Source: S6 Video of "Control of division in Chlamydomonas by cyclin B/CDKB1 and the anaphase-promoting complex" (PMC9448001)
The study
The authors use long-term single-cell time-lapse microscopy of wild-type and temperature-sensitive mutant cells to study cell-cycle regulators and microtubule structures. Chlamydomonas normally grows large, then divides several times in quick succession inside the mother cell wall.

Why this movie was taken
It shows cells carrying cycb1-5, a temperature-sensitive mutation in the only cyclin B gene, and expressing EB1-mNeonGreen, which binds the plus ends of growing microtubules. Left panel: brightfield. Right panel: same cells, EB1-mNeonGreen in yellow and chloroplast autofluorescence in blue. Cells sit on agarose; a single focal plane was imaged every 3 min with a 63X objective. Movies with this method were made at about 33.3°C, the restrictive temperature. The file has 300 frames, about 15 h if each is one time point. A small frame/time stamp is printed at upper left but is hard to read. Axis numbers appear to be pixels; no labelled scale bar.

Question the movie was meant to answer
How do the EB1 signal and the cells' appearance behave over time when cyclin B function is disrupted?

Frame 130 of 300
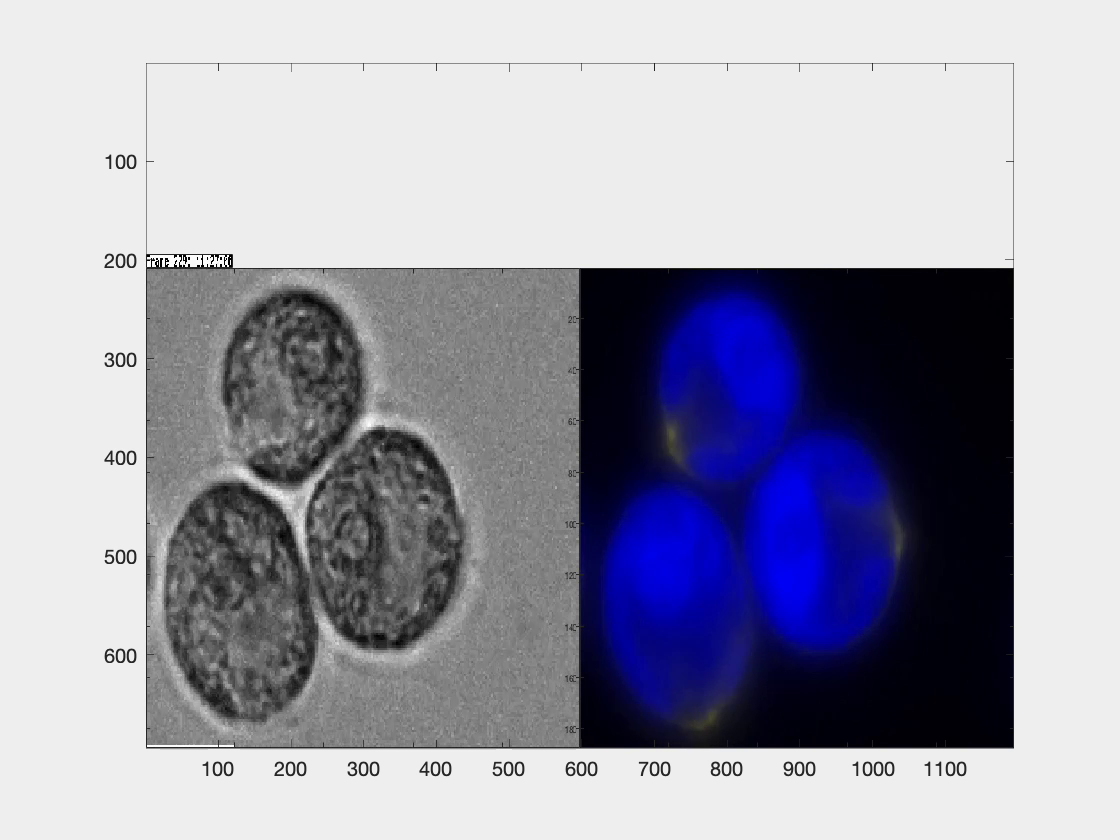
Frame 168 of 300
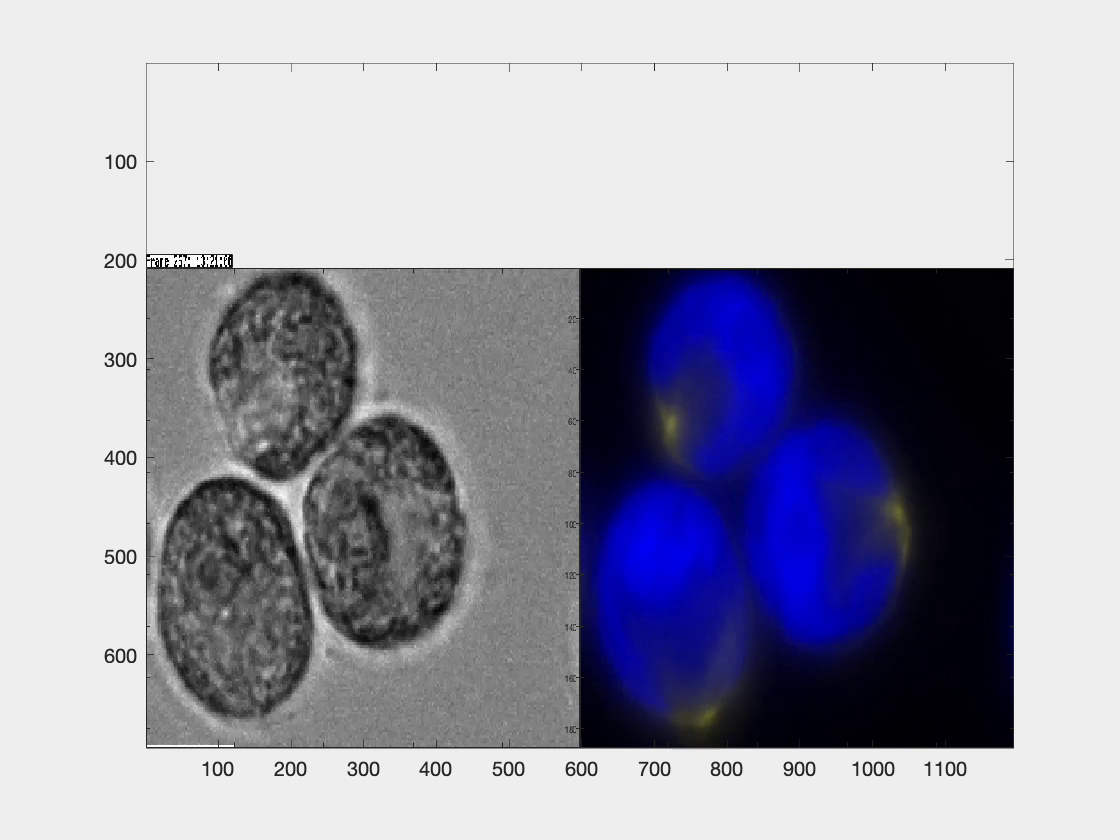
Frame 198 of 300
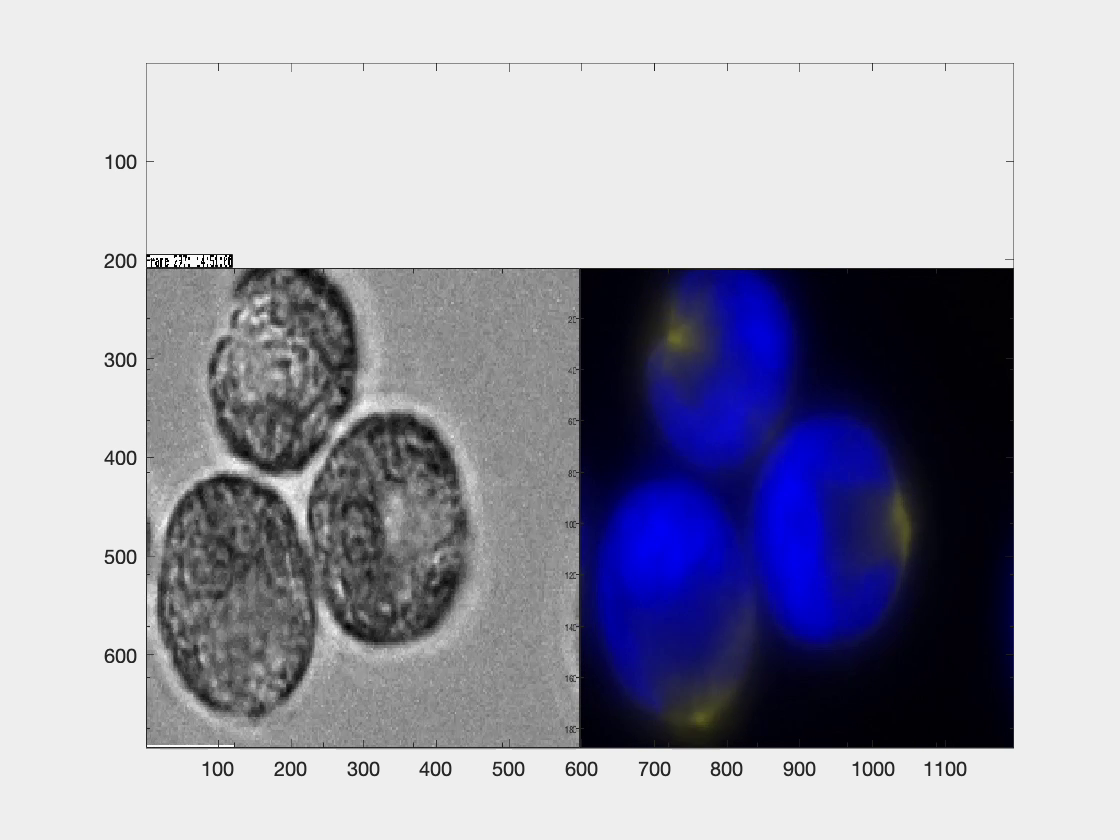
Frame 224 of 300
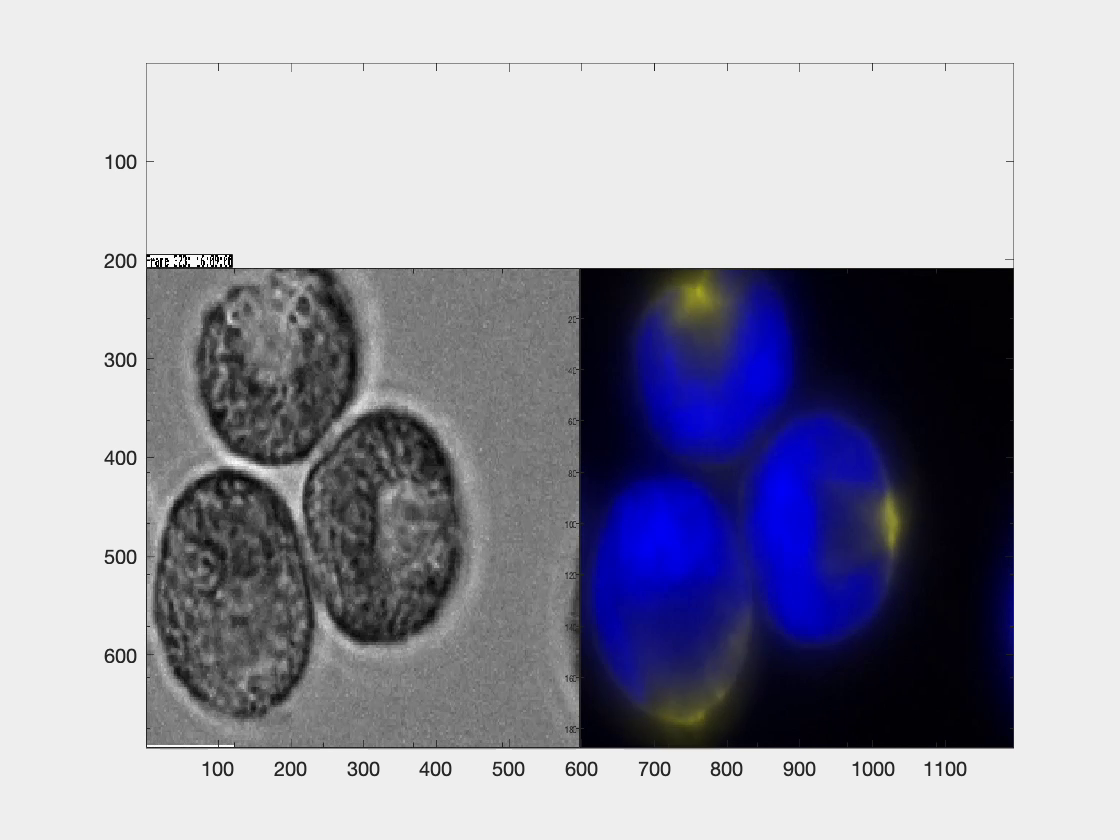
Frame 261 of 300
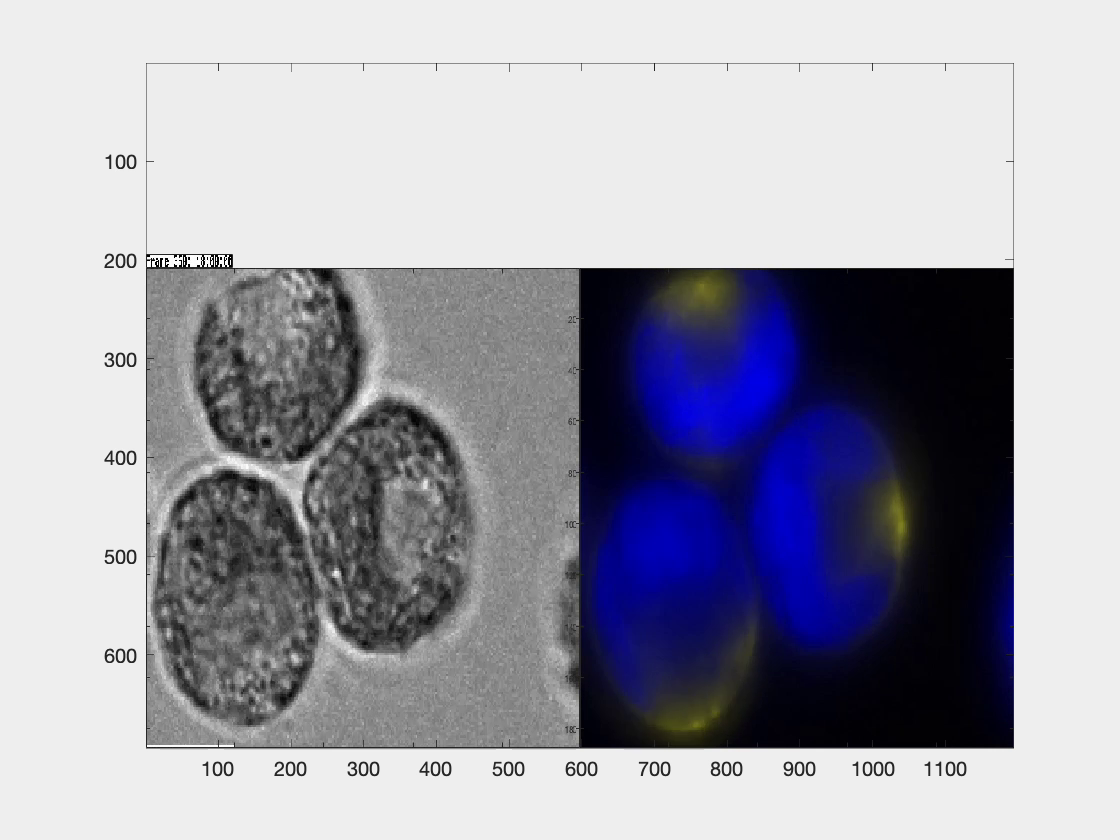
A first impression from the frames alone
Upper cell turns its whole polarity axis by more than a quarter turn, ending with the EB1 focus near the end of the cell outline. Seen: the EB1 focus moves from the lower flank to the upper end while the chloroplast opening and the notch turn with it. The outline rotates much less, and the other two cells keep their axes. Known: wild-type protoplasts rotate about 90 degrees inside the wall before first cleavage. Inference: rotation may be a pre-division step that does not need cyclin B or a spindle. One detail argues against simple equivalence. Here the focus starts on the flank of an elongated outline and ends near its tip, whereas wild-type rotation is expected to carry the pole away from the wall's anterior end. It may be a delayed, reversed or repeated rotation, motion driven by flagella or basal bodies, or passive rolling.

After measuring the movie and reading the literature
Cyclin-B-arrested algal cell turns inside its outline
In one of three algal cells filmed while arrested by loss of cyclin B, the cell body turned by about 110 degrees over roughly one and a half hours while its outline and both neighbours turned little, and stills of two other arrested cells in the paper also show turned poles without comment.

What could not be tested comes first. No wall is labelled, the movie is one focal plane, and the wild-type rotation that this might resemble was not found in the movies opened. Cause and equivalence are therefore open.

Background: in Chlamydomonas the EB1 focus marks the front of the cell, in the mouth of a cup-shaped chloroplast. The paper reports that cells without working cyclin B keep a single front focus and a shallow notch beside it.

Seen. In one of three cells this axis turns. The upper cell's EB1 focus stays at about 211-218° for over eight hours, then sweeps clockwise to about 100°, roughly 112°, with 10-90% of the turn in 93 minutes. The chloroplast mouth turns with it, within about 10° up to frame 212, so EB1 is not simply moving through a still cell. By eye, two dents travel round the outline in the same sense. The other two cells shift by only 8° and 13° over the event and do not turn in the whole movie. The track is smooth and no frames are spliced.

Inferred. The cell body turned inside a nearly stationary outline, about 70% likely. The outline axis ends within 10° of where it began, whereas rigid in-plane rolling would have swung it by about 110°. Against this, the axis swings up to about 20° at frames 202-206, mid-turn fits are poor, and the top of the cell is cropped during the turn.

Repeats. Fig 8 stills show 2 of 2 other cycb1-5 cells with poles turned by about 90° clockwise and 70-80° counter-clockwise, by eye; the passages read do not mention this. In the other movies, 0 of 9 cells turned comparably before spindle or cleavage (largest shift about 16°), nor did one cdkb1-1 cell by eye. Those recordings are short before division, so they neither supply a wild-type comparison nor show that turning is special to cyclin B loss.

Meaning. The first reader's idea, a pre-division rotation that does not need cyclin B, stays possible at about 25%. Two of three filmed cells never turn and the sense varies. I lean towards an overgrown, notched protoplast slipping within its wall, about 45%, also untested. The flank-to-tip argument is weak: the pole was off-axis from frame 1, and the right cell's pole sits on the flank throughout.

Pre-cleavage protoplast rotation is recalled textbook knowledge that I could not verify. What is new is one continuous track of a turn already visible, unremarked, in the paper's Fig 8 stills.

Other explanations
1. Delayed counterpart of wild-type pre-cleavage rotation, independent of cyclin B (about 25%). For: 70-112° size, notch present, 3 of 5 cycb1-5 cells including stills. Against: 2 of 3 cells in S6 never turn in 15 h; 0 of 9 cells in the other EB1 movies show a comparable turn; the sense is opposite in the two Fig 8 cells. Untested: no wild-type comparison and cyclin B function not measured in these cells. 2. Whole walled cell rolling, in part or out of plane (about 20%). For: wall unmarked, outline axis swings up to about 20°. Against: rigid in-plane rolling of an outline about 1.5 times longer than wide should have swung its axis by about 110°. 3. EB1 focus migrating in a still cell (<3%): chloroplast opening moves with it. 4. Drift, image rotation or spliced frames (<2%): neighbours still, smooth track. 5. Flagellar drive (about 5%): flagella not resolved; untested.

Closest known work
Nearest opened: PMC9448001, the source paper, in passages: same strain and arrest, single EB1 focus and notch; its Fig 8 shows pole turning unremarked. What is left as new is the continuous 3-min track of EB1 and chloroplast turning together in one cell, against a nearly fixed outline. PMC5717801, opened at matching words: only hit is 'rotation of basal bodies' in volvocine algae, a different event. PMC6560780, abstract in search only, not opened: daughter protoplasts of Astrephomene rotate during divisions; different species and stage. PMC8081180, abstract only, not opened: replication mutants with time-lapse. The wild-type Chlamydomonas pre-cleavage rotation of about 90° is textbook knowledge recalled, not verified; PMC4409525, PMC5868683 and PMC4247570 were tried and not available.

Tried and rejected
First watershed segmentation split cells wrongly and was discarded; replaced by blue-intensity watershed with ellipse fits to the free contour. Mid-turn fits (190-198) rejected as poor. Chloroplast-opening angle after about frame 212 not relied on (clipped). EB1 angles in other movies after spindle formation not used, because a central spindle has no pole direction. S2 viewed only: notch wobbles near the top without a comparable turn. Not done: dent angles were not tracked numerically; Fig 8 angles were not measured by software.

